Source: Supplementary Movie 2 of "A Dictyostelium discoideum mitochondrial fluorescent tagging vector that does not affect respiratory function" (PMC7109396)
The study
The authors build a plasmid, REMIT, that expresses the red fluorescent protein mRFPmars with a 33-residue N-terminal targeting sequence from the D. discoideum mitochondrial protein GcvH1. It is meant to send the red protein into the mitochondrial matrix. They test it as a marker in fixed and living cells.

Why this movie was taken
It is part of the live-cell test of the marker. Wild-type (AX3) cells carrying REMIT are filmed by confocal microscopy in a single optical plane, so anything leaving that plane disappears from view. Left panel: phase contrast, in grey. Right panel: mRFPmars fluorescence, in red, same field. No drug treatment is mentioned. The printed clock runs from 0.00 to 20.23 s; with about 16 distinct images this suggests roughly 1.3 s between images. The caption's 5 images per second is probably the playback rate. Scale bar 5 µm.

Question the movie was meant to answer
Where is the red signal in a living cell, what form does it take, and how does it change over time, if at all?

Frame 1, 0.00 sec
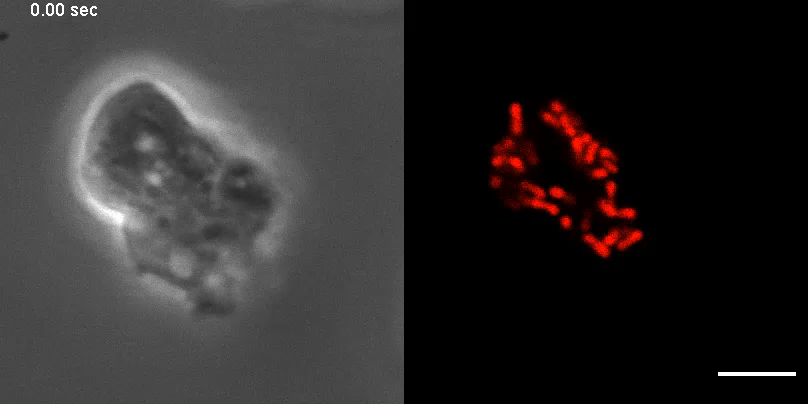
This is a single Dictyostelium amoeba, a cell that crawls on actin and feeds by engulfing or drinking its surroundings. Its many mitochondria supply ATP while the cytoplasm around them is constantly rearranged. In REMIT, the GcvH1 leader should direct mRFPmars to the mitochondrial import machinery, which would carry it through both membranes into the matrix. The signal would then report matrix-filled compartments. The film tests whether import is clean in a living cell, and whether the organelles move, change shape, fuse or divide.

At the start, mRFPmars is confined to dozens of separate short rods and dots, the longest about 2 µm, with almost no haze in the cytosol between them. That fits efficient import into discrete mitochondria rather than a connected network, although one optical plane can make a tilted rod look like a dot, and fainter bodies probably lie partly out of focus. The mitochondria crowd along both flanks and surround an unlabelled interior, which probably holds the nucleus or vacuoles. The tip of the smooth, rounded lobe and the ragged, vacuole-containing opposite end are nearly free of signal in this plane. One still cannot tell which end leads, or whether touching rods are fused.

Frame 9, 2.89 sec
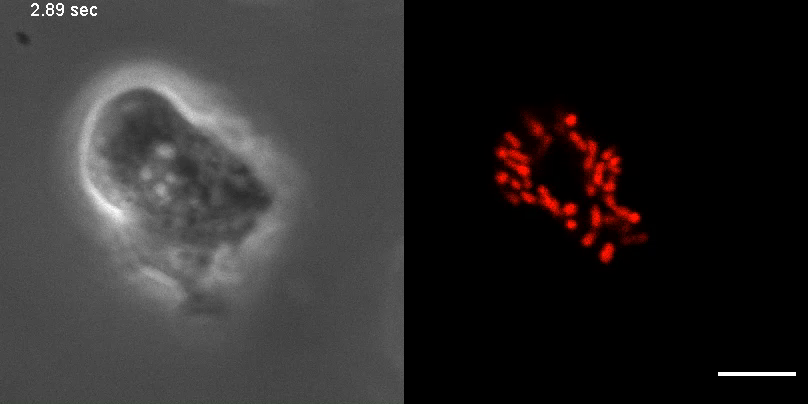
The cell has rearranged its mitochondria within 2.9 s while its lobe edge drew back only about 0.3 µm, so the cytoplasm is churning faster than the lobe moves. Many rods seem to have shifted or turned by roughly a micrometre, though matching individuals across this gap is uncertain. The rod that stood alone near the lobe tip is no longer recognisable, with only dim bodies nearby, and a bright rod near the opposite end now lies faint in about the same place, as expected if it tilted or sank out of the plane. In other Dictyostelium cells microtubules set mitochondrial speed and actin sets how many mitochondria move (PMC4801864); this movie labels neither.

The other end of the cell changed most. Of the two pale vacuoles about 1 µm wide in its ragged margin, one is gone and the other has given way to bright ruffled edge, while the blunt, dark bulge beside them has become a point. A contractile vacuole could have discharged, or the margin may have lifted out of focus.

The mitochondria now ring a rounder unlabelled area about 3 by 4 µm. It overlies pale vesicles, so vacuoles probably help exclude them, though a nucleus remains possible. mRFPmars stays in separate bodies; rods crossing or tilting could mimic fission or fusion.

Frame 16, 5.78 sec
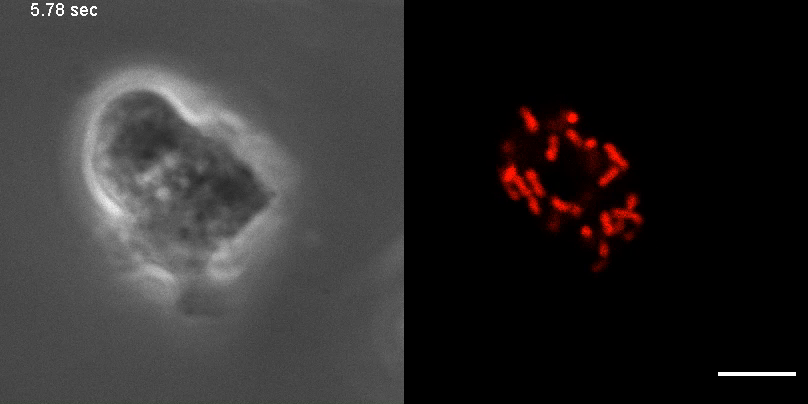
The cell moves its mitochondria unevenly: some hold their place while neighbours leave. A bright dot near the lobe and the short rod beside it sit within about 0.2 µm of where they were 2.9 s ago, assuming they are the same organelles. Yet further along the same flank, beyond the notch, the dense cluster has thinned to two rods, each about 1.5 to 2 µm long and meeting at an angle, with faint out-of-focus signal nearby. Since a shift of the whole cell or of focus would affect neighbours alike, local transport or cytoplasmic flow is the likelier cause, with some mitochondria perhaps tethered or simply outside the flow.

The mRFPmars signal in the plane has fallen by about 14%, but the mitochondria that remain are about as bright as before, so the missing ones probably moved above or below the plane rather than losing mRFPmars. Two blurred bodies near the lobe have been replaced by sharp rods, consistent with entry into focus. The unlabelled area persists while the vesicles over it rearrange. The two meeting rods could be touching, crossing or joined, so fusion remains unproven.

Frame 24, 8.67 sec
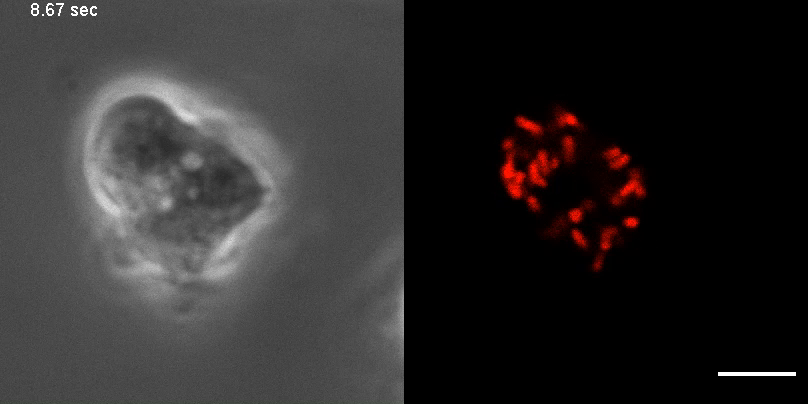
The mitochondria keep turning and changing places inside a cell whose lobe edge has drawn back only about 0.4 µm. The rod in the lobe has stayed at the same spot but swung by roughly 30° over 2.9 s, if it is the same organelle, while the bright dot nearby has again held its position. A local push from the cytoplasm, or a pull on one end of the rod, would explain this better than a shift of the whole cell.

On the notched flank, the two rods that met at an angle have given way to two shorter bodies lying side by side with a dimmer gap between them. If these are the same pair, the earlier contact was probably not fusion; tilting or replacement could explain the shortening without fission.

The rods bordering one side of the unlabelled interior have gone, leaving only a faint blur, while a round, pale vesicle about 1 µm wide is now clear within that interior. The vacuoles are evidently moving too. mRFPmars still stays out of the cytosol.

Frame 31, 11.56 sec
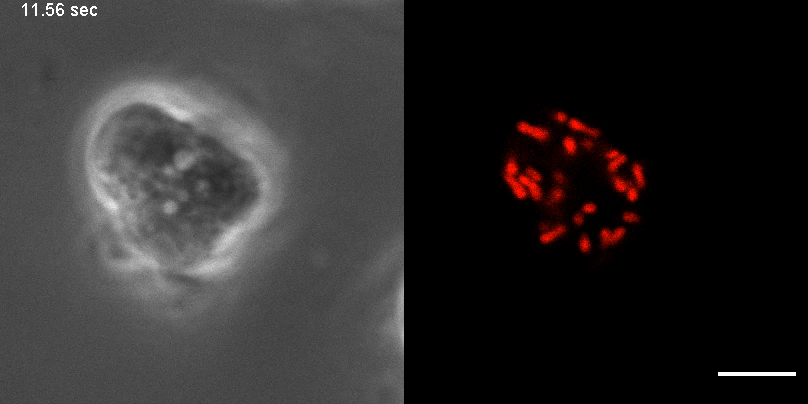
The cell has rounded up slightly. Its lobe edge has drawn in by about 0.5 µm, its pointed end has become blunt and the notch beside the lobe has flattened, probably because cortical actin and myosin are reshaping the edge. Inside, the mitochondria are rearranged again, with most of the bright ones now around the cell's periphery. The lobe rod has moved inward by about the same 0.4 to 0.5 µm with little further turning, so it was probably carried along with the retreating edge, and its earlier swing was not steady rotation.

Dim bodies now lie in part of the formerly unlabelled interior, whose emptiest area appears to have moved about 1.5 µm toward the blunted end as the pale vesicles rearranged. Such a mobile gap suits shifting vacuoles, though a displaced nucleus is not excluded.

Near the ragged end, a sharp rod replaces a blur while another rod fades almost completely, consistent with movement through the plane. The crowded flank cluster now resolves into separate, roughly parallel rods, suggesting packing rather than a fused network. A new V-shaped profile could be two touching rods or one bent one. mRFPmars remains in discrete bodies.

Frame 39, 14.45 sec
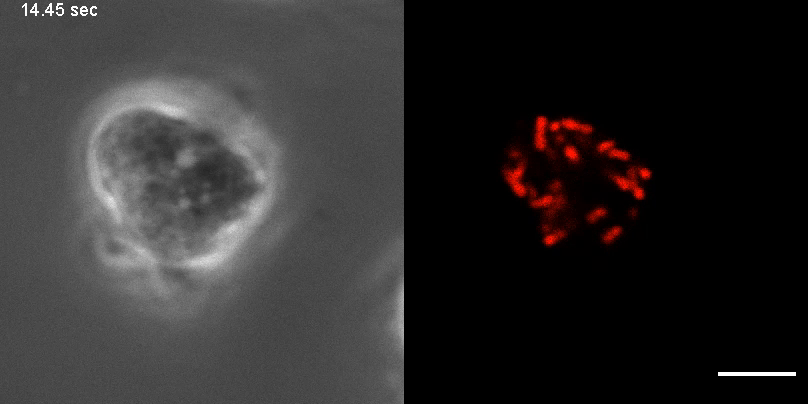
The cell swings individual mitochondria in bursts while their neighbours shift without turning. The lobe rod, which barely turned over the last interval, now stands about 70° from its earlier angle. This swing runs opposite to the one before 8.67 s, if the shortest turn is the true one. The rod is still about 2 µm long and its centre has moved only about 0.5 µm. That fits one rigid rod turning within the plane, if it is the same organelle. The dot beside it shifted by a similar distance while the lobe edge drew in by another 0.5 µm. The shift may therefore come from the edge, but the turn needs an uneven local push, or a motor pulling one end.

The blunted end is pointed again, so the rounding there was brief, probably reflecting a cortex that keeps changing its tension. Between that point and the ragged end, a V-shaped profile has given way to one straight rod, and two nearby dots to another short rod. Tilting or exchange through the plane explains both without fission or fusion. On the crowded flank, rods overlap again and one has turned away. The soft haze nearby is local, so it is probably out-of-focus mitochondria rather than cytosolic mRFPmars.

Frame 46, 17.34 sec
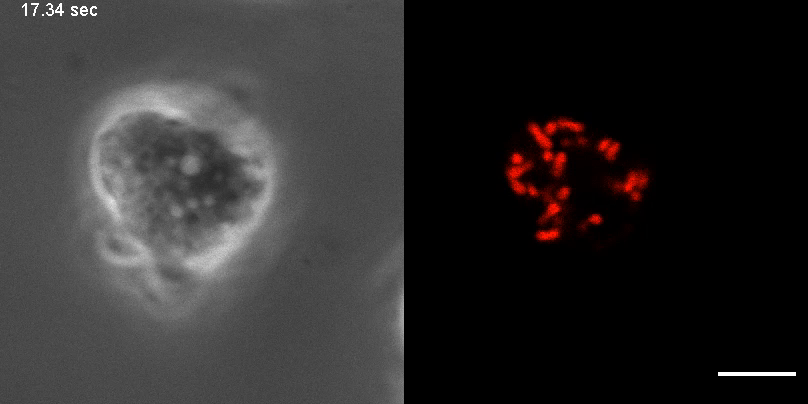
The cell has brought its vacuoles into clearer view, and few mitochondria lie among them. Several round, pale vesicles, the largest just over 1 µm wide, now stand out in phase contrast and overlie the area without sharp mRFPmars-labelled bodies, which has not grown, and into which only a blur extends from the cluster at the blunted end. This strengthens the case for exclusion by vacuoles, though a nucleus could share the space.

The lobe rod has swung back by about 40°, undoing roughly half of its last turn, with its centre nearly fixed and its length still about 2 µm. It thus rocks rather than rotates, like a rigid body pushed or pulled locally, if it is one organelle throughout. On the notched flank, two mitochondria that lay almost end to end now lie side by side, so if they are the same pair, their contact was not fusion.

Sharp rods have replaced the haze on the opposite flank, supporting out-of-focus mitochondria as its source. One rod between the pointed and ragged ends has almost vanished while others stay bright, which suggests exit from the plane rather than bleaching. The pointed end is blunt and indented once more, so its cortex is still remodelling.

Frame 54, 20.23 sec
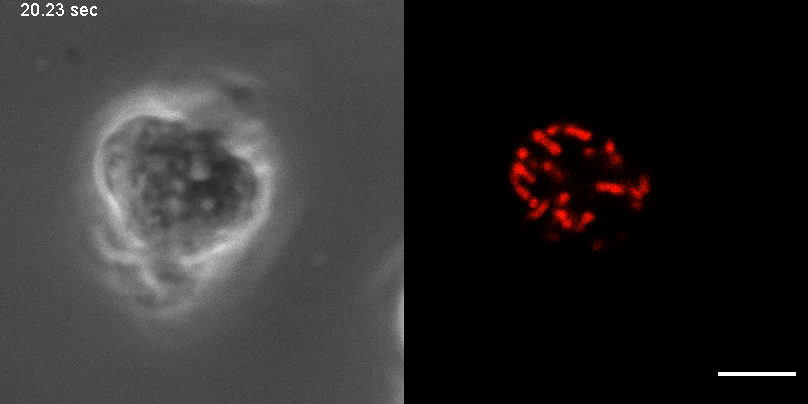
The cell has brought a sharp mitochondrion, about 1.8 µm long, into the vesicle-rich interior, where only a blur extended 2.9 s ago, so the rod probably rose or tilted into the plane, or slid in from the cluster at the blunt end. It lies between two pale vesicles that remain visible and themselves carry little mRFPmars, so vacuoles exclude mitochondria only locally, and a nucleus filling that whole gap is less likely.

On the flank opposite the notch a bright rod has faded to a blur while its neighbours stay bright, again suggesting exit from the plane. The lobe rod turned only slightly, and it and an adjacent rod shifted inward together by about 0.5 to 0.7 µm, probably carried by the cytoplasm as the cortex drew in.

Over the 20 s, mRFPmars stayed in discrete, mobile rods and dots with a dark cytosol, consistent with stable targeting to mitochondria. The signal in the plane fell by more than a third, yet the brightest mitochondria dimmed by only about 7%, so most of the loss probably reflects organelles leaving the plane as the cell rounded up. Curved and branched profiles could be touching rods; no fusion or fission is demonstrated.

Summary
The REMIT leader should send mRFPmars through the mitochondrial import machinery into the matrix, so the signal would report matrix-filled organelles. At 0.00 s this amoeba held about 30 separate rods and dots, at most about 2 µm long, in a dark cytosol. Within 2.9 s many had moved or turned, and the ragged end lost its two distinct vacuoles. Between 5.78 and 11.56 s some held their place while neighbours moved or left the plane, and pale vesicles, probably vacuoles, shifted through the interior. A rod in the lobe, if it is one organelle, rocked: it swung about 30° by 8.67 s, then about 70° the other way by 14.45 s, then back about 40° by 17.34 s. By 20.23 s a sharp rod lay among the vesicles, where only a blur had been. Meanwhile the lobe's edge drew back by about 2.2 µm, roughly 0.1 µm/s, and the cell became more compact, probably through cortical contraction. In other Dictyostelium cells microtubules set mitochondrial speed and actin sets how many mitochondria move (PMC4801864); this movie does not separate motor pulling, actin-driven flow and vacuole movement.

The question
The movie answers this partly. Form and motion are clear: every image shows mRFPmars in discrete rods and dots, with little diffuse signal. The bodies shift, turn and pass through the plane within seconds (compare 0.00 with 5.78 s, and 11.56 with 14.45 s). Confinement persists to 20.23 s, but the signal in the plane falls by about 38%. The brightest bodies dim by only about 7%, so most of that loss is probably mitochondria leaving the plane as the cell rounds up, with modest bleaching possible because the display clips the brightest values. Size and shape fit mitochondria, but no second marker confirms this, and the images cannot distinguish matrix from membrane. Fusion and fission remain unresolved: there are only eight images, 2.9 s apart, rods cross and tilt, and earlier work found only about one event of each kind per minute per cell (PMC3492061), so 20 s could easily contain none. Without an untagged control, the movie cannot show whether REMIT alters mitochondrial behaviour.

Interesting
First, the lobe rod rocked back and forth in bursts (8.67 to 17.34 s), shifting by only about 0.5 µm or less per interval, roughly as the lobe edge retreated. It may be tethered, pulled at one end, or pushed as the cortex draws in. Confidence is moderate, since its identity is inferred. Faster volumetric imaging with a microtubule marker, then nocodazole or latrunculin, would test this.

Second, mitochondria left much of the vesicle-rich interior empty, yet one later appeared between vesicles (20.23 s). Vacuoles probably exclude them locally, while a nucleus may contribute. Confidence is moderate. Nuclear, endosomal and contractile-vacuole markers, with altered osmolarity, would identify the excluding structure.

Third, mitochondria were largely absent from the pale, ragged margin as the cell compacted (0.00 and 20.23 s). A thin, actin-rich zone may exclude them, or this region may lie outside the optical plane. Confidence is low. Z-stacks with LifeAct and a cytosolic volume marker would distinguish these, and myosin II-null cells would test whether contraction gathers mitochondria inward.

